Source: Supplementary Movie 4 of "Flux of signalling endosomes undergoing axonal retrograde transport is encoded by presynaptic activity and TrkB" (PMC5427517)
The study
The authors grow rat hippocampal neurons in microfluidic devices that separate nerve terminals from cell bodies, label material taken up at the terminals, and film it in the axons. They ask how synaptic activity and the neurotrophin receptor TrkB relate to transport towards the cell body.

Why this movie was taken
It is one of a set comparing resting neurons, stimulated neurons, and stimulated neurons pretreated with a drug. Here neurons (14-17 days in vitro) had 100 nM K252a, a tyrosine kinase inhibitor that also acts on TrkB, for 30 min. Terminals then got a 5 min pulse of depolarising high K+ buffer (56 mM) with fluorescent cholera toxin subunit-B (CTB), followed by wash and about 2 h in growth medium. Magenta is CTB, an endocytic and retrograde tracer; the grey image appears to be transmitted light. Single panel: one axon channel, imaged near the soma chamber; the frames do not label which end faces the soma. Live confocal imaging, 500 frames over 94.81 s (about 0.19 s apart). Scale bar length is not given for the movie.

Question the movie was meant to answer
How many CTB-labelled carriers are seen in the axon channel after this treatment, and how, if at all, do they move?

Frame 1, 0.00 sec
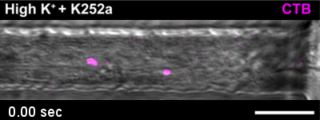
The channel holds a bundle of fine hippocampal axons, visible in transmitted light as faint lengthwise striations between its walls, linking nerve terminals in one chamber to cell bodies in the other. At the terminals, CTB binds the ganglioside GM1 on the plasma membrane and is internalised with it. Some of this membrane enters endosomes and related carriers, which dynein hauls along axonal microtubules, whose minus ends point toward the soma. From other work, neurotrophin-activated TrkB can travel in such carriers as a signalling endosome. High K+ depolarises terminals, opening calcium channels and driving vesicle release and compensatory endocytosis. The experiment asks whether blocking TrkB kinase activity with K252a, which also hits other kinases, changes how much of that uptake becomes retrograde traffic.

About two hours after the pulse, CTB has reached this part of the axons, but few carriers are in view: two bright, well-separated puncta, apparently in different axons. One is elongated, which could mean a tubular carrier, two adjoining ones, or movement during the scan. The scattered faint specks are too weak to separate from noise. Such sparse traffic would fit reduced uptake or carrier dispatch, but only the comparison movies can test that. One frame cannot show whether either carrier is moving.

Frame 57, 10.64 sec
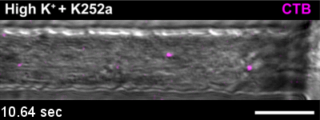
Both bright CTB carriers are being actively hauled along their axons, so K252a has not stalled the transport machinery for them. Each heads toward the visible mouth, covering about 1.3-1.4 scale bars in 10.6 s without a clear reversal, but in runs broken by pauses. The leader nearly stops at 3.6-5.1 s and again at 6.3-7.0 s, the other at 8.0-9.1 s. Their later pauses fall at different moments, as expected if each carrier's motors detach, re-engage or meet obstacles. The elongated carrier was probably two adjoining cargoes: a small one separates from it by about 0.8 s and then only creeps forward. If this mouth opens into the soma chamber, which the imaging site suggests, dynein is probably the driver.

A dimmer carrier runs the opposite way from the start, two to three times faster than the bright pair, passing the leader near 2.2 s and the other near 5.3 s without visible delay, probably on separate tracks or axons. Kinesin-driven anterograde movement is plausible. It starts at one of the specks I had called indistinguishable from noise, so at least one was real cargo. Traffic is sparse but mobile, which would fit fewer carriers being dispatched better than blocked motors.

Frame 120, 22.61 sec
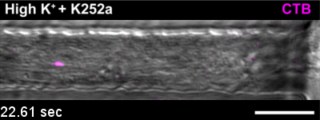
Cargo keeps flowing through K252a-treated axons: as the first two carriers drop out of view, a new, brightly CTB-loaded one enters from the far end and runs toward the visible mouth. It covers nearly a scale bar in about 4 s, quickening slightly and travelling about twice as fast as the first pair's average over the opening 10 s. It is long and bent at 20.52 s, then compact with a faint tail, and its length exceeds the distance it moves in one frame. That favours a flexible tubular endosome or two carriers travelling together over scan smear.

The leading bright carrier nearly stops, blurs by 12.54 s and is gone by 14.63 s. The second keeps moving until about 16 s, then fades before it could have reached the mouth. Both probably followed their axons out of focus, so delivery to the soma was not seen.

Fainter cargo moves as well. One small carrier runs away from the mouth, about 0.7 scale bar between 11.2 and 12.7 s. Another runs inbound ahead of the long carrier for about 1.5 scale bars between 16 and 20 s, then fades. Bright arrivals remain sparse, but counting them alone misses dim traffic.

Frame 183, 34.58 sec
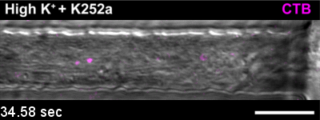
Retrograde-candidate transport stays fast in the K252a-treated axons: the long CTB carrier runs about two and a half scale bars toward the visible mouth by 32.68 s, at nearly constant speed. It fades around 28-31 s and brightens again, so dimming here probably reflects depth, not cargo loss. Near 33.7 s it meets a small carrier coming from the mouth; their signals overlap briefly and part again by 34.0 s. The long carrier goes on ahead as a fading speck, while the dim ring behind it at 34.58 s is the outbound cargo, compact in the frames on either side. Neither organelle reverses or divides here.

A second bright carrier enters from the far end by 30.59 s and travels even faster. Another small carrier runs outbound from 23.8 s, dimming but trackable, passing the long one near 28.7 s and the second near 34.0 s without evident delay. All four follow nearly the same path, so they could share one axon, with dynein and kinesin cargo on separate microtubules, or lie in adjacent axons. Bright carriers remain few, but those present move well.

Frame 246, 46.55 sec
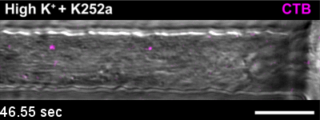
K252a-treated axons keep importing CTB membrane from the far end: two more bright carriers enter, making about six headed for the visible mouth since the start. One, in view from 38.8 s, covers about two scale bars between 40.66 and 46.55 s at nearly steady speed. The other appears at 42.56 s, hardly advances and looks elongated at 44.46 s, then runs nearly as fast as its predecessor, as if motors had briefly disengaged or met an obstacle. The earlier fast carrier travels over two scale bars by 40.66 s and is lost before 42.56 s, so delivery remains unseen.

The outbound carrier that met the long one crosses this fast carrier near 37.1 s and reaches the far end by about 43.7 s, brightening and dimming as it goes. Both dim at the same spot, supporting a shared path that dips out of focus. The earlier small outbound carrier instead stops at about 36.3 s, roughly one scale bar short of the far edge; a faint spot stays there, probably the same cargo parked. Drug-treated traffic is thus modest but bidirectional and fast, and outbound cargo pauses too.

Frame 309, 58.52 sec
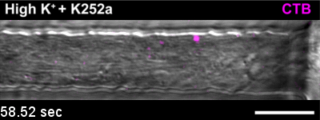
K252a-treated axons now send a burst of traffic toward the visible mouth. The most heavily CTB-loaded carrier so far enters by 48.64 s, beside the channel wall, and covers nearly three scale bars by 58.52 s. It runs fast but not continuously: it halts for about a second at 52.1-53.0 s, and again from 57.9 s to the end of this interval. It is probably a large or multivesicular endosome, an autophagosome or a tight cluster; CTB alone cannot say which. Its size does not keep it from moving fast between stops.

The late entrant from the last interval runs until about 49.3 s, then hardly advances until about 55 s while the large carrier overtakes it near 53.6 s, and resumes briskly though dimmer. Each stops while the other is running for part of the time, which suggests local causes, such as motor detachment or obstacles, rather than the drug stopping transport. The carrier ahead of them fades by about 49 s.

Two dimmer carriers enter along a deeper path, by 48.9 and 54.5 s. The first runs on toward the mouth, and the second soon fades. A weak spot stays where the small outbound carrier stopped earlier, so that cargo may still be parked. Arrivals are clustered, so short counts would mislead. No convincing opposing run appears.

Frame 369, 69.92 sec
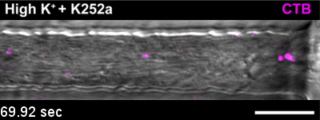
Even the most heavily loaded CTB carrier works in stops and runs. Its halt, begun at 57.9 s, lasts until 61.0 s; it then runs, hesitates near 63.5-64.2 s, runs on into the mouth region and stops again from 67.5 s. The dimmer carrier it had overtaken keeps moving during the first halt and closes in behind it, which points to local motor detachment or an obstacle rather than a general drug-induced arrest. By 69 s this dimmer carrier has edged around the stopped one and moved ahead of it toward the mouth, so whatever holds the large carrier is not blocking that path. A deeper inbound carrier is lost on the way.

At 68.8 s a large, elongated carrier enters the channel from the mouth and travels inward, lying beside the stopped compact one at 69.92 s. If this mouth faces the soma, this is cargo leaving the cell-body side, probably on kinesin. The two adjoin by passing, so their contact shows no fusion.

Another inbound carrier, in view from 62.5 s, travels almost two scale bars between 64.22 and 69.92 s, with one more entering behind it. Traffic remains biased toward this mouth despite K252a.

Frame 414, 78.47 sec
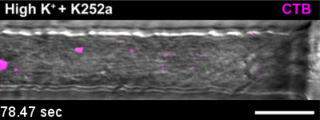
A K252a-treated axon now carries a large, brightly CTB-labelled carrier away from the visible mouth, about three and a half scale bars in 8.5 s, passing inbound cargo without visible delay. It is the elongated carrier that came in through the mouth at 68.8 s, so no reversal happens inside the channel. If this mouth faces the soma, the driver is probably kinesin; it may be recycled membrane sent outward, or retrograde cargo that switched motors beyond the field.

Cargo also leaves through the mouth. The dim carrier that had edged past the stopped one reaches the channel edge by about 71 s. The compact, heavily loaded carrier stays put until 74.1 s, a halt of about 6.6 s in all, then advances half a scale bar to the edge by 75.62 s and is gone by 77.14 s. These are the first apparent exits, though delivery to a cell body remains unseen.

Another inbound carrier covers about two scale bars, dims and is lost after 75.62 s. Several faint carriers follow, crowded enough to blur identities, and the largest signal yet appears at the far end. Traffic is denser than at the start, so sparse dispatch is no longer a fair summary.

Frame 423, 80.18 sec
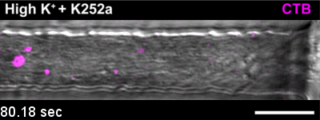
Cargo load and speed differ sharply among carriers in these K252a-treated axons. The most heavily CTB-loaded carrier so far enters from the far end as one rounded body and covers only about 0.3 scale bar in 1.7 s, while a small carrier ahead covers about 0.5 and pulls away on a diverging path. The large one could be a multivesicular endosome, autophagosome or cluster, slowed by drag in a thin axon or by few engaged motors, but its apparent size may be inflated by saturation. A gap inside it at 80.18 s is too brief to call a lumen.

The outbound carrier keeps its pace, covering nearly 0.9 scale bar to draw level with this body, probably in another axon. A second, smaller carrier also runs outbound, almost 0.8 scale bar, brightening as it comes into focus, so the outward run was not a one-off. A dim inbound carrier stands still until about 79.4 s, then restarts. Traffic is therefore still bidirectional, with stalls confined to individual cargoes.

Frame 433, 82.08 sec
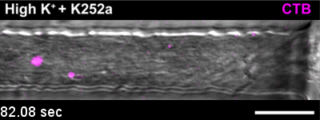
K252a-treated axons still support long-range transport both ways. The outbound carrier, followed since it entered through the visible mouth at 68.8 s, leaves at the far end soon after 81.13 s, having crossed the whole imaged channel, over five scale bars in about 12.5 s, without a clear stall. Its CTB signal looks two-lobed at 80.75 s, so it could be a flexible endosome or two carriers travelling together. The smaller outbound carrier keeps going but dims after 80.75 s. A faint signal just ahead of the small inbound carrier at 82.08 s may be the same cargo meeting it, or a tubule on the inbound one.

The most heavily loaded carrier advances steadily by 0.3 scale bar, so it is slow but not pausing; the small one ahead covers 0.4 and the restarted dim one almost 0.5. That still fits drag or few engaged motors on large cargo. Its internal gap is gone by 80.56 s, arguing against a stable lumen. One spot by the wall stays put, perhaps stalled cargo or stuck tracer.

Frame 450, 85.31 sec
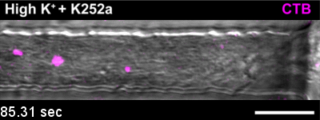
Motors on the most heavily CTB-loaded carrier now stall briefly and restart. It advances until 83.22 s, makes essentially no headway until about 84.17 s, then gains 0.2 scale bar by 85.31 s, at least as fast as before. So its slowness is not steady drag alone; motor detachment or a local obstacle is likely too. Other cargo runs through that same second, again arguing against a general stop by K252a.

The small inbound carrier travels nearly a full scale bar, three times the big one's distance. It spreads and dims around 83.2-83.6 s, then is compact again, as expected if its axon dips out of focus. The faint signal ahead of it at 82.08 s is behind it by 82.65 s and farther back by 83.22 s, so this was probably opposing cargo passing on another track, rather than a tubule.

A new inbound carrier enters by 84.17 s, two-lobed at 84.74 s and then more compact, suggesting flexible membrane or a close pair. The dim carrier moves on intermittently.

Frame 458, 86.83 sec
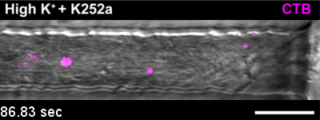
Individual CTB carriers in the K252a-treated axons keep changing pace independently, as expected if each depends on its own motors and track. The most heavily loaded one gains about 0.1 scale bar by 86.07 s, then slows to roughly a third of that rate, so its restart was short-lived. The small carrier ahead runs almost 0.4 scale bar at a fairly even pace, and the dim one near the visible mouth covers about the same, now without a clear stop.

The two-lobed entrant creeps until about 85.9 s, with its lobes nearly separate, then speeds up with them close together, and dims. Lobes that part and close while travelling together fit a flexible tubule or a linked pair; fission is not shown. A diffuse signal follows it, probably deeper inbound cargo.

A faint spot ahead of the small carrier closes on it between 86.26 and 86.64 s, then cannot be separated from it. It is probably outbound cargo passing, since the small carrier runs on unchanged.

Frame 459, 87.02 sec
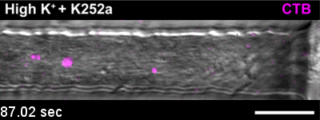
Over this 0.19 s, the CTB carriers in the K252a-treated axons simply continue their separate runs. The small inbound carrier gains about 0.07 scale bar, its usual quick pace, while the most heavily loaded one shifts by only about 0.02, too little to tell slow hauling from a pause.

The two-lobed entrant is the most informative. Both lobes sharpen into distinct round spots and advance together by about 0.04 scale bar, with their spacing almost unchanged. Moving in step fits a linked pair or a tubule with swollen ends on one track, and their sharper outline probably means the axon is nearer focus. Fission is still not shown.

The dim carrier near the visible mouth moves on but fades, probably leaving focus. No clear spot has emerged behind the small carrier, so my reading of outbound cargo passing it remains unconfirmed.

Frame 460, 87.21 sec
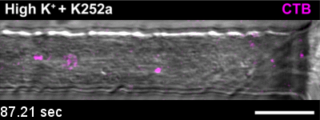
The most heavily CTB-loaded carrier has probably gone out of focus rather than come apart. In 0.19 s its solid body becomes a dim, broken ring of similar width, too fast and too symmetrical for the membrane to have dispersed along a thin axon. The axon texture in transmitted light changes in the same frame, and spots appear near the visible mouth, so the focal plane itself probably shifted. The ring is therefore poor evidence for a lumen or for bursting, and its apparent displacement cannot be read as a run. The ring at 34.58 s may likewise have been defocused cargo.

Motors elsewhere carry on: the small inbound carrier gains about 0.07 scale bar, and the two-lobed entrant about 0.05. A labelled bridge now joins its lobes, which favours one tubule with swollen ends, though blur between two close carriers could look the same. The spots near the mouth may be cargo at another depth, not new arrivals.

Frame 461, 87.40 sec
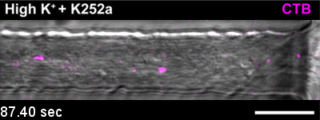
The most heavily CTB-loaded carrier fades further, leaving only scattered specks around its last position. They spread across the bundle as much as along it, whereas fragments of a broken endosome should stay within a thin axon, so progressive defocus remains likelier than rupture. Whether the carrier is still moving cannot be read.

Two small carriers just inside the visible mouth now look outbound: each shifts about 0.06-0.08 scale bar away from it, while the nearby axon texture stays roughly in place. Kinesin-driven export is plausible if this is the soma end, though one step, soon after a focus change, is thin evidence.

The small inbound carrier gains another 0.07 scale bar. A faint spot now behind it could be the outbound cargo thought to have passed it, which weakly supports that reading. The two-lobed entrant becomes one continuous bar whose front edges forward while its rear barely moves, further favouring a flexible tubule, though defocus may be merging two neighbours.

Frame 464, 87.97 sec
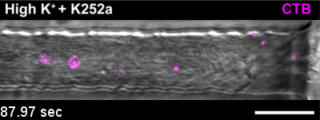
The most heavily CTB-loaded carrier is intact. Its scattered specks gather into a bright ring with an inner spot by 87.97 s, just as the two-lobed entrant blurs into a diffuse patch and the axon texture changes again. Opposite changes in two carriers at once fit a focal shift across axons at different depths, so the ring still does not show a lumen, and rupture is now very unlikely.

Two-way transport in the K252a-treated axons is better supported. The faint spot behind the small inbound carrier backs away steadily, about 0.2 scale bar in 0.57 s, as expected of outbound cargo that has passed it. One small carrier near the visible mouth also runs outward about 0.2 scale bar; the other slows after its first step, so its run is less certain. The inbound carrier gains over 0.2 scale bar, while the two-lobed one advances 0.1 before blurring. The bright spot close to the wall near the mouth lies where the dim inbound carrier should be at its earlier pace, so that carrier has probably kept moving and come back into focus.

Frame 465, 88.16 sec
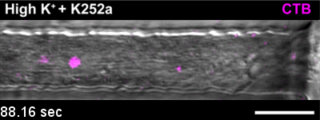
The most heavily CTB-loaded carrier returns as a solid, compact body of about the same width as its ring 0.19 s earlier. Membrane is unlikely to lose and refill a cavity that fast, so the ring was most likely defocus, and the carrier has come through intact, with no lumen or rupture shown. Now that its position can be read again, it makes essentially no headway over this step, which could be slow hauling or another brief pause of its motors.

The small inbound carrier advances about 0.05 scale bar but dims, so its motors remain engaged as its axon probably leaves the focal plane. The two-lobed entrant is still a faint, irregular patch whose motion cannot be read. Near the visible mouth, the dim inbound carrier fades again while shifting about 0.03 scale bar toward the mouth, in line with its earlier direction, so transport there probably continues just out of focus. The faint outbound spot behind the small carrier is no longer distinguishable, so its run cannot be extended.

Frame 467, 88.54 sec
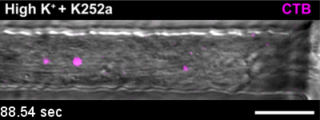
The most heavily CTB-loaded carrier is again being hauled slowly toward the visible mouth. It gains about 0.02 scale bar in each step, near its earlier pace, so its lack of headway at 88.16 s was at most a brief pause. Its outline also tightens while staying solid, probably as it comes closer to focus, so its size had been inflated by blur.

The two-lobed entrant condenses from a diffuse patch to one compact spot with a faint halo, while advancing about 0.04 scale bar. Refocusing explains the condensation; the missing second lobe could mean a tubule that has shortened or turned, or a lobe still out of focus. Fission is not shown.

The small inbound carrier covers about 0.11 scale bar, mostly in the first step. The dim inbound carrier near the mouth stays weak but gains about 0.04 scale bar, so it is still moving toward the mouth though poorly focused. Weak specks reappear ahead of the small carrier, too briefly to assign direction.

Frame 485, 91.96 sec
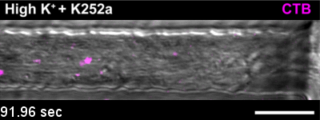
K252a-treated axons show independent stop-start motor behaviour in both directions. The most heavily CTB-loaded carrier makes no net headway from 88.54 to about 90.3 s, then restarts and accelerates, gaining almost 0.2 scale bar. So the slow hauling I reported at 88.54 s gave way to another stall. A faint inbound cargo passes alongside during that stall, again pointing to a local cause such as motor detachment or an obstacle.

The two-lobed entrant dims, probably out of focus, and a compact spot likely to be it then runs up to the large carrier's rear by 91.96 s. They may share a track or lie in adjacent axons; contact or fusion is not shown. The large carrier restarted before they met.

One outbound carrier covers about 0.75 scale bar, passing the small inbound one near 90.25 s, which is lost soon afterwards. Another outbound carrier slows smoothly almost to a halt beside the large one. A diffuse inbound cargo and a brighter one enter from the far end, so supply continues.

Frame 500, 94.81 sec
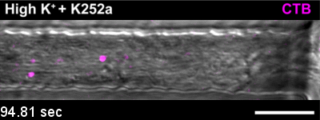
K252a-treated axons end the recording with cargo still moving both ways and each carrier setting its own pace. The most heavily CTB-loaded carrier gains about 0.16 scale bar by 92.91 s, then only 0.08 over the remaining 1.9 s, so its acceleration was another short burst. The bright entrant at the far end hesitates until about 92.5 s, then runs nearly half a scale bar. Two fainter inbound cargoes keep similar or slightly lower speeds, so large load or local obstacles probably slow the big carrier.

The spot at that carrier's rear becomes inseparable from it, and the joint outline stays variable, round in some frames and elongated in others up to about 94.6 s. That fits two cargoes lying side by side as well as one deformable body; fusion is not shown. A faint inbound spot emerging ahead by 92.91 s could be the rear spot having overtaken, or the faint cargo that ran alongside during the earlier stall. An outbound carrier runs about 0.9 scale bar steadily until 94.24 s, then cannot be distinguished.

Overall, transport persists despite K252a, with sparse early traffic and later clusters. Whether the drug reduced carrier number or loading needs the comparison movies.

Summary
Nerve terminals internalise CTB with their membrane, and motors carry some of it along axonal microtubules. Travel toward the visible mouth is probably dynein-driven and retrograde: it is the main direction here and in the comparison movies, which are titled as retrograde flux. Opposing cargo then probably uses kinesin. In these K252a-treated axons, two bright carriers moved toward the mouth at 0-11 s, in runs and pauses, while a dim one ran the opposite way. About four more bright inbound carriers followed by 46.55 s. A heavily loaded one then ran nearly three scale bars between 48.64 and 58.52 s, halted at 52.1-53.0, 57.9-61.0 and 67.5-74.1 s, and left through the mouth at about 76 s; a dimmer one had slipped past it and reached the edge near 71 s. A large outbound carrier entered at the mouth at 68.8 s and crossed the whole imaged channel by about 81.3 s. The most heavily loaded inbound carrier, present from 78.47 s, crept forward with stalls at 83.2-84.2 and 88.5-90.3 s. Its apparent break-up at 87.21-87.97 s was probably defocus, since it was solid again by 88.16 s. Cargo still moved both ways near 94 s.

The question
Few bright carriers are present at once: two at 0.00 s, one at 58.52 s and three at 85.31 s. Counting dim cargo, about 12-17 carriers cross a line in the middle of the channel toward the mouth in 94.81 s, and about seven cross outbound; focus changes and crowding prevent an exact count. The same count gives roughly 35-44 inbound in the stimulated movie, 11-17 at rest and 13-21 with ANA-12. So this K252a-treated channel carries about a third of the stimulated traffic, close to resting. Inbound speed is not lower: the median is about 0.25 scale bar per second, against about 0.2 at rest and 0.24 with ANA-12. Fewer carriers, rather than slower ones, would fit reduced uptake or dispatch at terminals. But this is one channel per condition, K252a hits other kinases, absolute speeds are unavailable, and delivery to cell bodies was not seen.

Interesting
First, CTB also travels outbound, most clearly at 68.8-81.3 s. That carrier came in from beyond the mouth, so it could be membrane recycled from the soma, or retrograde cargo that switched motors outside the field. Outbound cargo also appears in the stimulated movie, so K252a need not cause it; the resting and ANA-12 movies show almost none at mid-channel. In other work, Rab5 endosomes in hippocampal axons move both ways with a strong retrograde bias [PMC6385319]. Photoactivating tracer at one end, with acute dynein or kinesin inhibition, would test the origin.

Second, the heaviest late carrier moves slowly and intermittently, yet the large one at 48.64-58.52 s ran fast between complete stops, and other cargo passed it while it was stopped. Load alone therefore seems insufficient; local obstacles, axon calibre or motor number may matter. I am moderately confident. Super-resolution imaging of axon width and cargo, with LC3, Rab7 and motor labels, could separate these and identify the carriers.

Third, some carriers look two-lobed, notably the entrant at 84.74-87.40 s, whose lobes travel together and become bridged. This suggests a tubular endosome or a linked pair; confidence is low because focus was changing. Fast volumetric imaging with a second membrane label, followed by correlative electron microscopy, would distinguish them.

